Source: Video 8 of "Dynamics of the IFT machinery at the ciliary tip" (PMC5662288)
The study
The authors use total internal reflection (TIR) fluorescence microscopy of living Chlamydomonas reinhardtii, a green alga, to follow intraflagellar transport (IFT), the movement of protein trains along flagella between base and tip, and the motors involved.

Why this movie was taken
To image two IFT motors at the same time in one surface-adhered cell. The strain is a d1blic mutant carrying two tagged transgenes: KAP-GFP, marking the non-motor subunit of kinesin-II, and D1bLIC-crCherry, marking the light intermediate chain of dynein-1b. Left panel: KAP-GFP; right panel: D1bLIC-crCherry, same field, both in greyscale. The 488 and 561 nm lasers alternate (60 ms each) to avoid bleed-through. No drug treatment or PhotoGate bleaching is stated for this movie. Recorded at 8.3 frames per second, played in real time; no clock is printed. Scale bar 3 µm in each panel. Flagellar base and tip are not labelled in the frames. Anterograde means base to tip, retrograde tip to base.

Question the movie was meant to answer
How does each tagged motor move along the flagella, in which directions, and how do the two signals relate to each other?

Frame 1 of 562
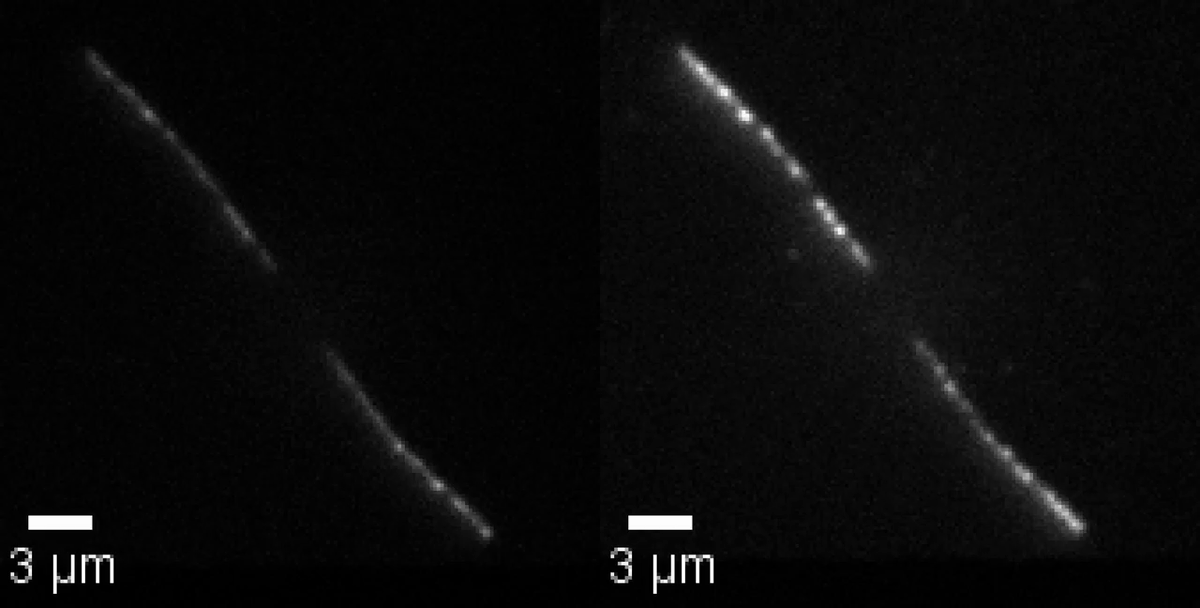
A single Chlamydomonas cell has stuck its two flagella flat to the glass, so evanescent illumination picks out the motors inside them. The cell body lies out of the field, probably above the dark gap of about 4 µm, which makes the facing ends the proximal sides and the far ends the tips. Each flagellum is visible for roughly 12-14 µm.

Inside, IFT trains run between membrane and axonemal doublets. From other work, kinesin-II hauls trains to the tip carrying dynein-1b as inactive cargo; there, trains are remodelled and dynein-1b drives them back. Kinesin-II's return in Chlamydomonas is thought to be largely diffusive, off the trains. KAP-GFP and D1bLIC-crCherry, followed together, can test this: both should share anterograde tracks, but mainly dynein should make retrograde ones.

At this moment both motors are loaded along both flagella. D1bLIC sits in many distinct puncta, probably trains, merging into a brighter stretch toward the far ends. KAP forms a fainter, more continuous line with fewer spots, as a mix of train-bound and free motor would, although weak signal could also blur it. One KAP spot in the distal upper flagellum matches a bright D1bLIC punctum, consistent with a shared train. One frame cannot give direction.

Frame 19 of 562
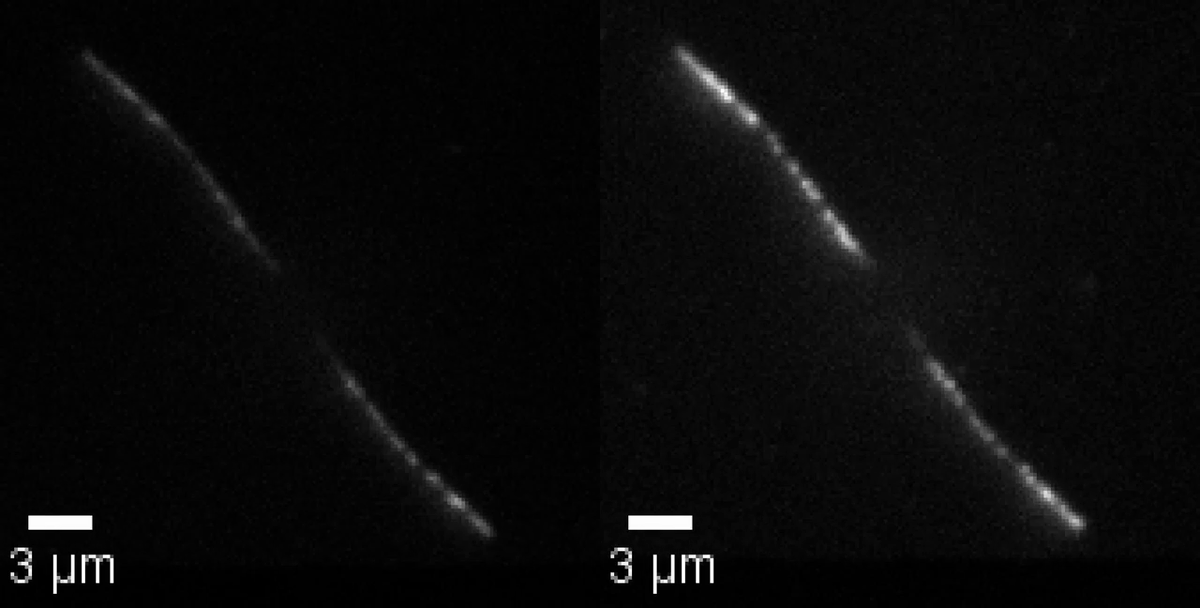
Kinesin-II is already carrying dynein-1b outward along both flagella at full anterograde speed. In the lower flagellum, one distal train marked by both KAP and D1bLIC advances about 1.1 µm in 0.6 s, roughly 2 µm/s, close to the ~2.2 µm/s reported for anterograde IFT in Chlamydomonas (PMC7652414). In the upper flagellum, distal D1bLIC puncta move tipward at a similar rate, so at least part of the bright distal stretch is a dense file of arriving trains that overlap.

Not every train runs that fast. The most proximal D1bLIC punctum of the upper flagellum and a train with both motors in the proximal lower flagellum move only 0.3-0.5 µm in the same time. They may be held up, or may not yet have reached full speed after entering.

Several D1bLIC puncta lack an equally clear KAP partner. These could be dynein-1b returning without kinesin-II, but dim KAP would look the same, and no return track stands out yet.

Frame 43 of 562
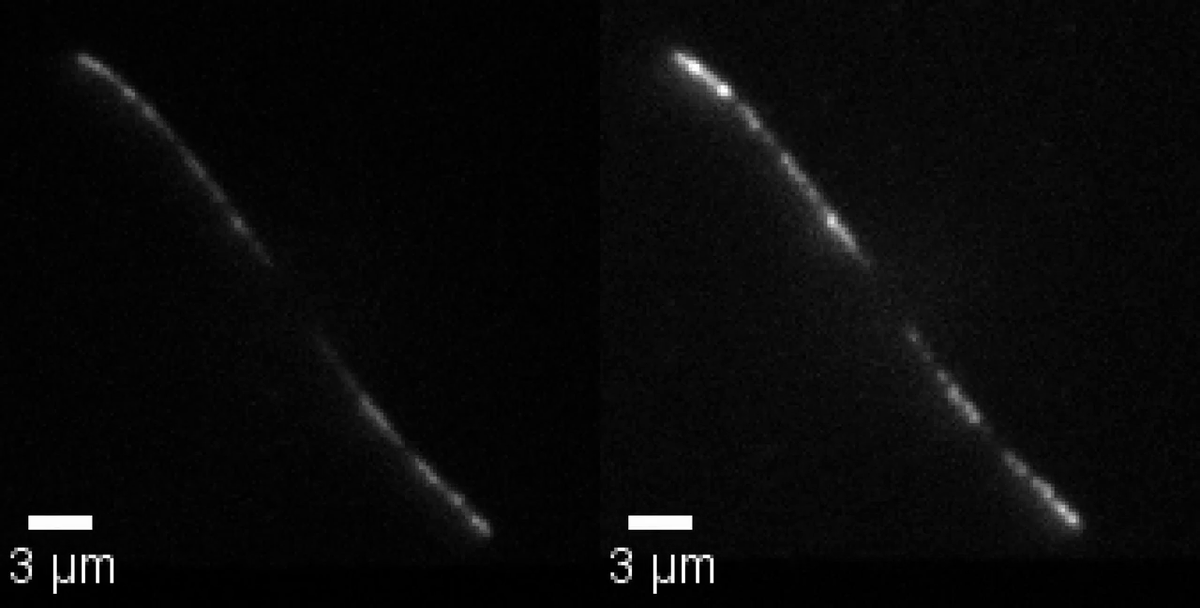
Trains near the bases are gaining speed while distal ones reach the tip. In the upper flagellum, a bright proximal D1bLIC punctum keeps its place in the row and advances about 1 µm tipward in 0.7 s, roughly 1.5 µm/s. In the lower flagellum, a proximal train carrying both KAP and D1bLIC covers about 1.2 µm, having moved much more slowly just before. A slow start followed by normal running fits trains that are briefly held near the base, perhaps by membrane glycoproteins stuck to the glass, better than a lasting jam.

The distal shared train of the lower flagellum comes within about a micrometre of the tip, still with both motors, so kinesin-II stays on board at least that far. Near the upper tip, KAP and D1bLIC brighten together, consistent with delivery, though closer glass contact would brighten both too.

Matching KAP and D1bLIC movement supports shared trains. A faint D1bLIC spot in the proximal lower flagellum begins to move toward the base without clear KAP, too briefly here to call a return track.

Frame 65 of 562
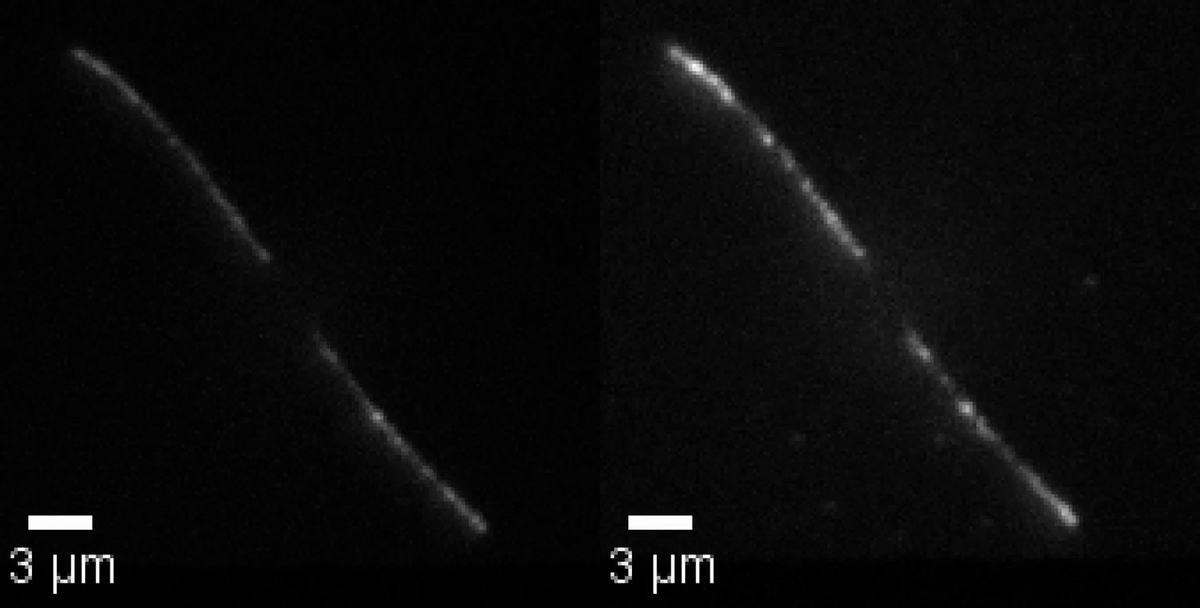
Kinesin-II and dynein-1b ride together on trains moving at near-normal speed. In the lower flagellum, matching KAP and D1bLIC puncta persist and advance together about 0.9 µm in 0.7 s, roughly 1.3 µm/s over the glass and a little faster along the flagellum, which itself shifts slightly the other way. In the upper flagellum, one D1bLIC punctum with a fainter KAP partner advances about 1.4 µm, near 1.9 µm/s. The slower pair may be dragging membrane that sticks to the glass, but it is not stalled.

Dynein-1b also appears to travel back. In the lower flagellum, a faint D1bLIC spot moves over a micrometre toward the base at roughly 1.8 µm/s, with no KAP partner, as expected if dynein-1b drives the return without kinesin-II. It joins a proximal D1bLIC punctum that then stays in place. The track is short and dim, so this is tentative.

In the upper flagellum, the bright proximal D1bLIC signal broadens into a cluster.

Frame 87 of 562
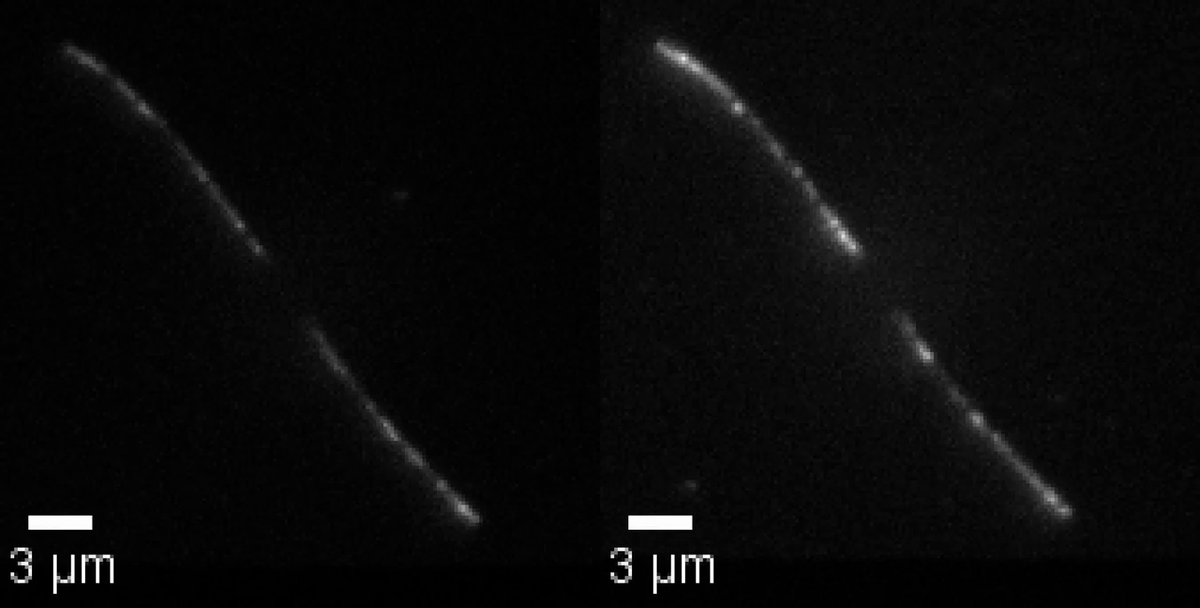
The cell is gliding, upper flagellum leading: both flagella shift about 0.5 µm over the glass in 0.7 s, close to the 0.9 µm/s reported for two-flagella gliding (PMC3679542). In that study, glides followed the pausing of returning trains, whose dynein-1b pulls the axoneme along; paused outgoing trains never preceded one. A D1bLIC cluster near the upper base brightens and stays almost fixed over the glass as its flagellum slides past, so it could hold such a train, but its earlier direction is not resolved.

In the trailing lower flagellum, a proximal D1bLIC punctum also stays put over the glass, as if tethered. Dynein there would pull the other way, so it is an unlikely driver.

Anterograde transport continues. One isolated upper train carrying both motors advances 2 µm, roughly 2.2 µm/s along the axoneme once the glide is subtracted. The lower flagellum's shared train advances 0.7-0.9 µm against the glide, still with both motors. The upper tip brightens and then fades in both channels, which delivery or changing glass contact could explain.

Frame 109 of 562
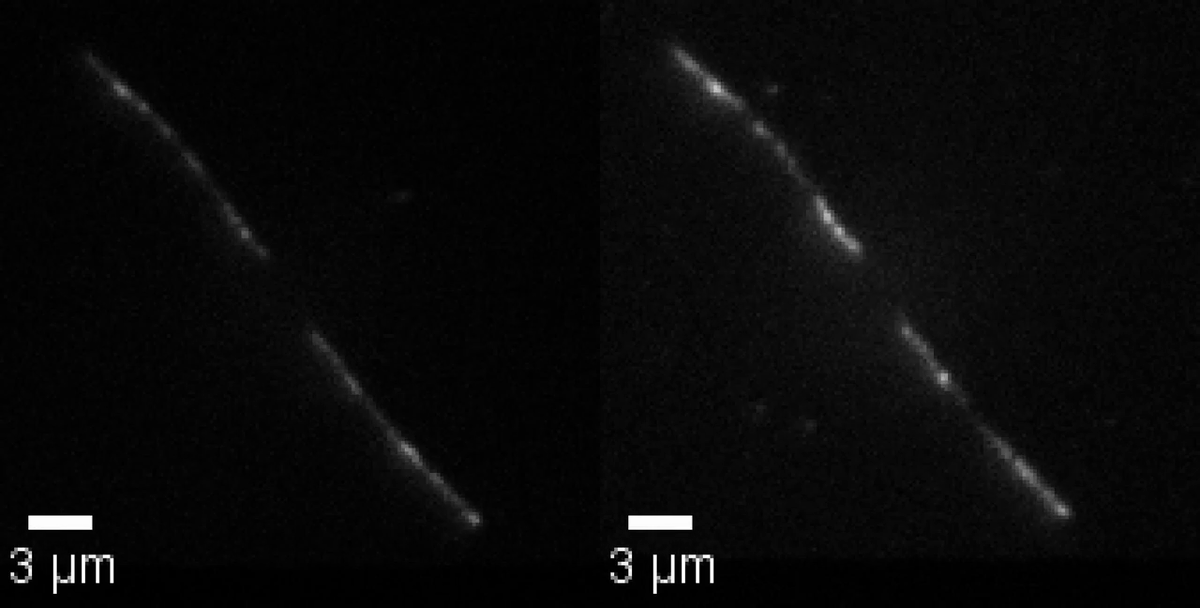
Several trains now run tipward at about 1.9 µm/s, ordinary anterograde speed. In the upper flagellum, the isolated train from my last note advances another 1.3 µm in 0.7 s and still carries both motors, with a dimmer D1bLIC punctum following. In the lower flagellum, the D1bLIC punctum that had been fixed over the glass sets off and moves about 1.4 µm distally with a faint KAP partner. It went from standstill to full speed, so a tether or other hold probably released. Gliding has largely stopped: the lower tip holds position, so this is transport along the flagella.

The lower flagellum's older shared train keeps a strong KAP spot, while its D1bLIC is weaker and spread out. A lasting loss of kinesin-II is therefore unlikely.

A bright D1bLIC punctum near the upper base holds for about half a second, then begins to creep tipward, so it is at least partly a waiting outgoing train. The upper tip fades and returns in both channels, probably by lifting off the glass, so its dimming is weak evidence of dynein-1b turnaround.

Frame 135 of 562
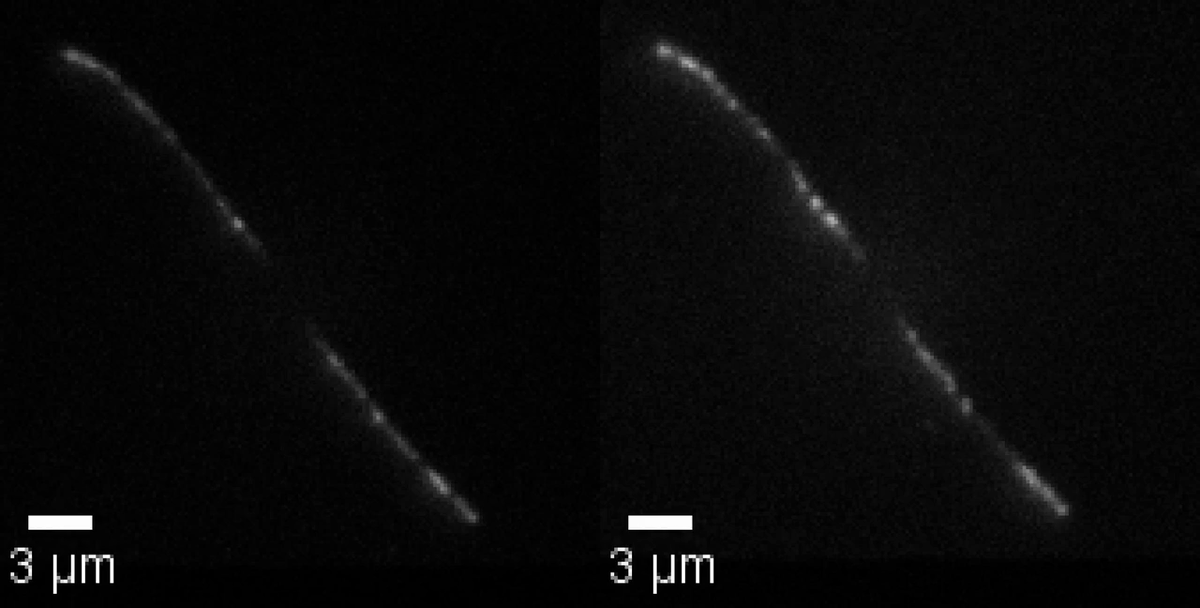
Anterograde transport dominates both flagella, with kinesin-II and dynein-1b on the same trains. In the lower flagellum, the KAP spot on the older shared train advances about 1.9 µm in 0.8 s, and the D1bLIC punctum behind it covers 1.7 µm with its KAP partner. Near the upper base, a paired KAP and D1bLIC punctum moves about 1.8 µm distally, probably a newly entered train.

These trains travel at roughly 2.0-2.3 µm/s, matching the anterograde speed reported for Chlamydomonas (PMC7652414). Such similar speeds suggest freely running trains under one kind of motor, with the holds I saw near the bases being local and brief. In other work, trains on adhered flagella paused only rarely (PMC3679542).

The upper flagellum's visible distal end reappears while its base stays put, supporting the view that its tip had lifted and has settled onto the glass. D1bLIC stays bright there and KAP strengthens later, perhaps as loaded trains arrive, but closer glass contact would brighten both.

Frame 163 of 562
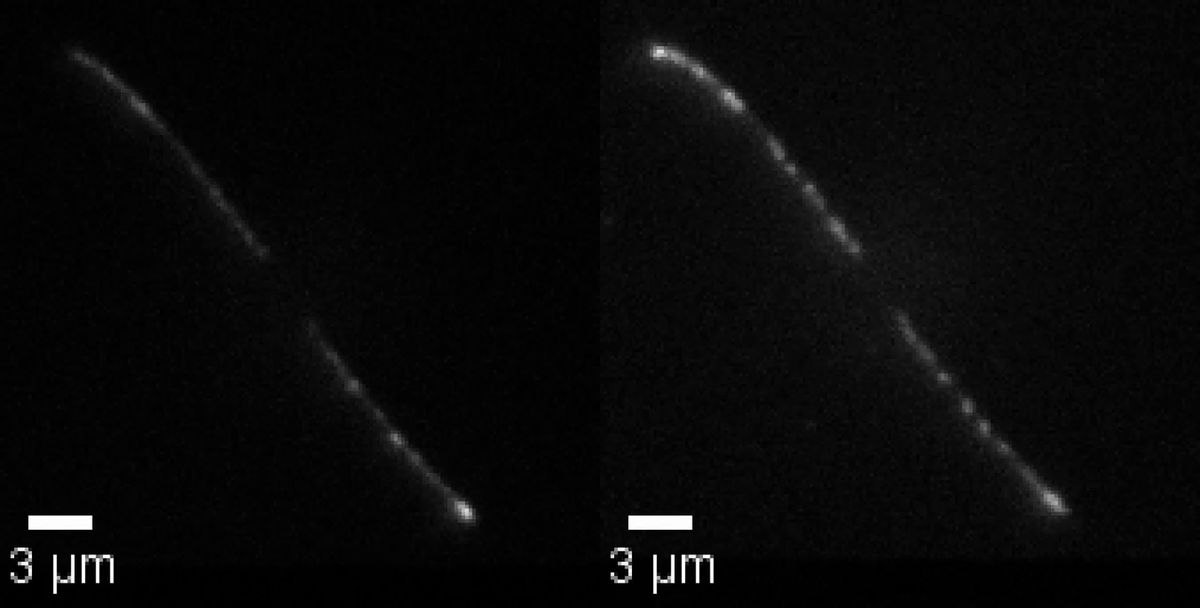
Loaded trains are delivering kinesin-II and dynein-1b to the lower flagellum's tip, while some dynein-1b already heads back. Three KAP spots 3-5 µm apart each advance about 1.3-2 µm in 0.8 s with D1bLIC partners, roughly 1.6-2.4 µm/s. The leader, the older shared train, ends within about half a micrometre of the visible tip, where KAP brightens sharply.

In the distal lower flagellum, a D1bLIC streak runs the other way, about 1.5 µm toward the base in 0.6 s (near 2.4 µm/s), and then stops. No comparable KAP streak accompanies it, so this looks like dynein-1b returning without kinesin-II. It is dim and short, and faint KAP could be missed.

In the upper flagellum, two D1bLIC puncta just over a micrometre apart travel about 2 µm tipward in file; KAP stays with the trailing one but dims. A more distal D1bLIC cluster keeps its KAP partner. D1bLIC reappears near the base, where new trains or returning dynein-1b are both possible. The upper tip flickers in both channels, so it is poor evidence of motor separation.

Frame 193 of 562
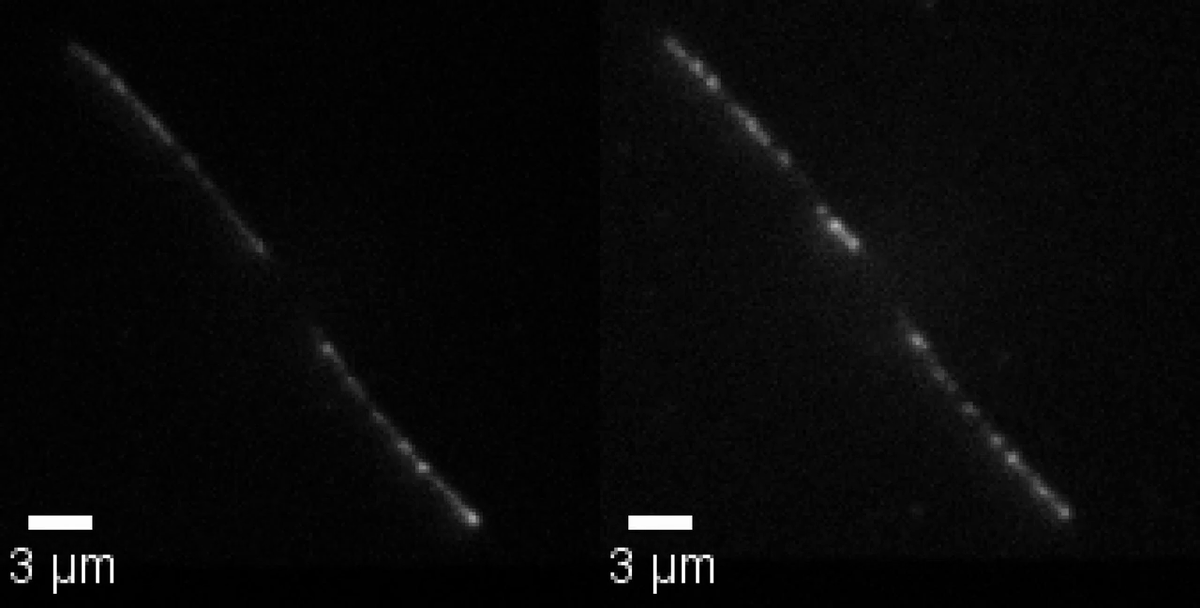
The two motors now part at the lower flagellum's tip. The shared train that arrived there leaves KAP almost as bright as before, while D1bLIC at the tip falls by about 30%. A D1bLIC punctum without a matching KAP track leaves the tip and moves over a micrometre baseward at roughly 2.2 µm/s. Dynein-1b is thus departing on a return train while kinesin-II stays behind, in keeping with other Chlamydomonas work in which KAP mostly leaves the trains at the tip (PMC5451262).

Near the upper base, D1bLIC brightens into a cluster with little KAP. One train, faint in KAP, leaves it and moves about 1.3 µm tipward, opening a gap. The rest stays close by for about a second and drifts slightly toward the base. Waiting outgoing trains and returning dynein-1b may both contribute.

Outgoing traffic continues in the lower flagellum: a new punctum with both motors appears near the base, and a mid-flagellar train advances 1.85 µm (about 1.9 µm/s). The upper tip swings between images, so its motor ratio is unreliable.

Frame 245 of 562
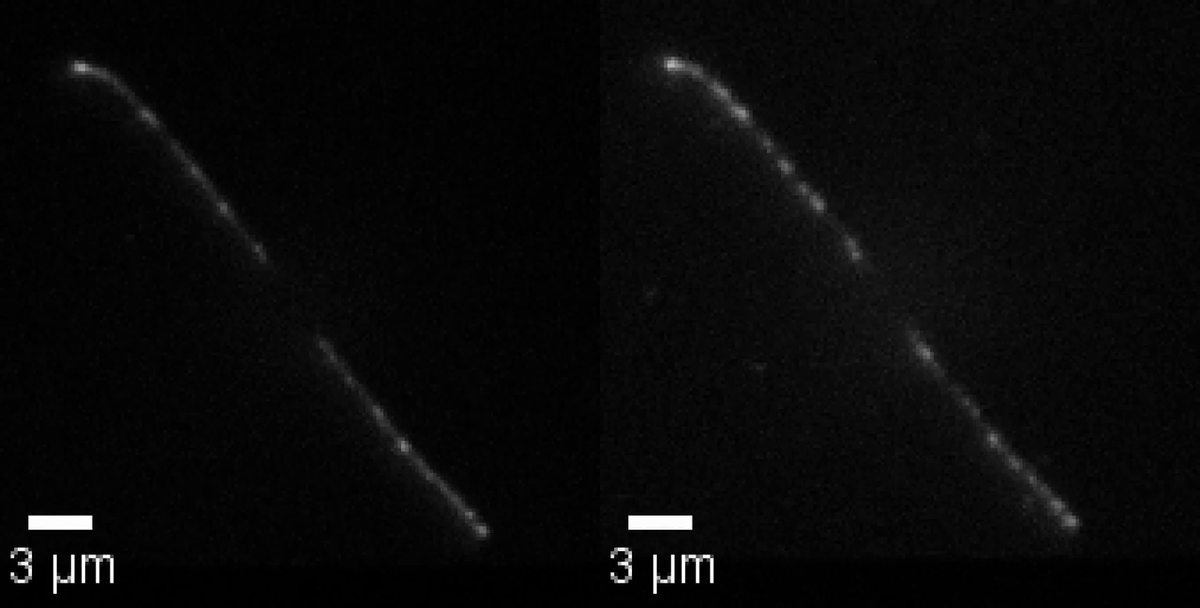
Much of the dynein-1b held near the upper base now sets off toward the tip, so the cluster included waiting outgoing trains. Its D1bLIC puncta leave in order and cover about 2.6 µm over the glass in 1.7 s (roughly 1.6 µm/s); a KAP spot travels with the rear of the group from the start and becomes clear later. Returning dynein-1b is not excluded for the rest, since the cluster had drifted baseward with little KAP. The train ahead advances about 2.7 µm, and a new D1bLIC punctum with KAP appears at the vacated base.

The cell has also begun to glide the other way, lower flagellum leading, by about 0.55 µm. Outgoing upper trains therefore move nearer 1.9 µm/s along their axoneme.

In the lower flagellum, the train that had appeared near the base travels 3.8 µm tipward. The dynein-1b leaving the lower tip meets another incoming train and cannot be followed past it.

The upper tip bends repeatedly, and both motors brighten when it hooks, so changing glass contact could explain this as well as train arrival.

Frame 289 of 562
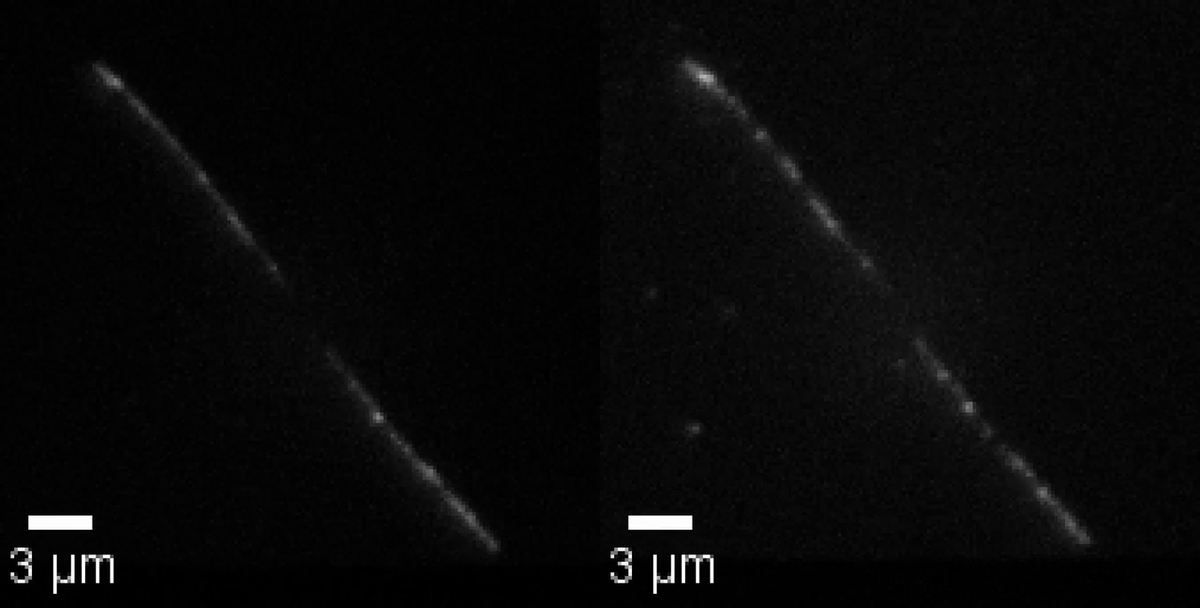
The cell glides faster, lower flagellum still leading. Over 1.5 s that tip advances about 0.85 µm and the upper flagellum's proximal end follows, roughly 0.6 µm/s. In other work dynein-1b on stopped returning trains pulls the leading flagellum forward (PMC3679542), so dynein in the lower flagellum is the probable puller, but I cannot identify which trains.

Anterograde transport continues through the glide. In the lower flagellum, the D1bLIC punctum near the base goes about 3.2 µm tipward over the glass, 2.2 µm/s, or about 1.6 µm/s along the flagellum; its KAP partner is faint early and bright by the end. In the trailing upper flagellum, D1bLIC puncta keep their order and advance 1.7-2.4 µm against the glide, so they run at about 1.7-2.2 µm/s along the axoneme. Trains thus keep near-normal speed whether their flagellum leads or trails, as expected if they move on the axoneme rather than the glass. The most distal one carries KAP into the upper tip region, and a new punctum with both motors enters at the base.

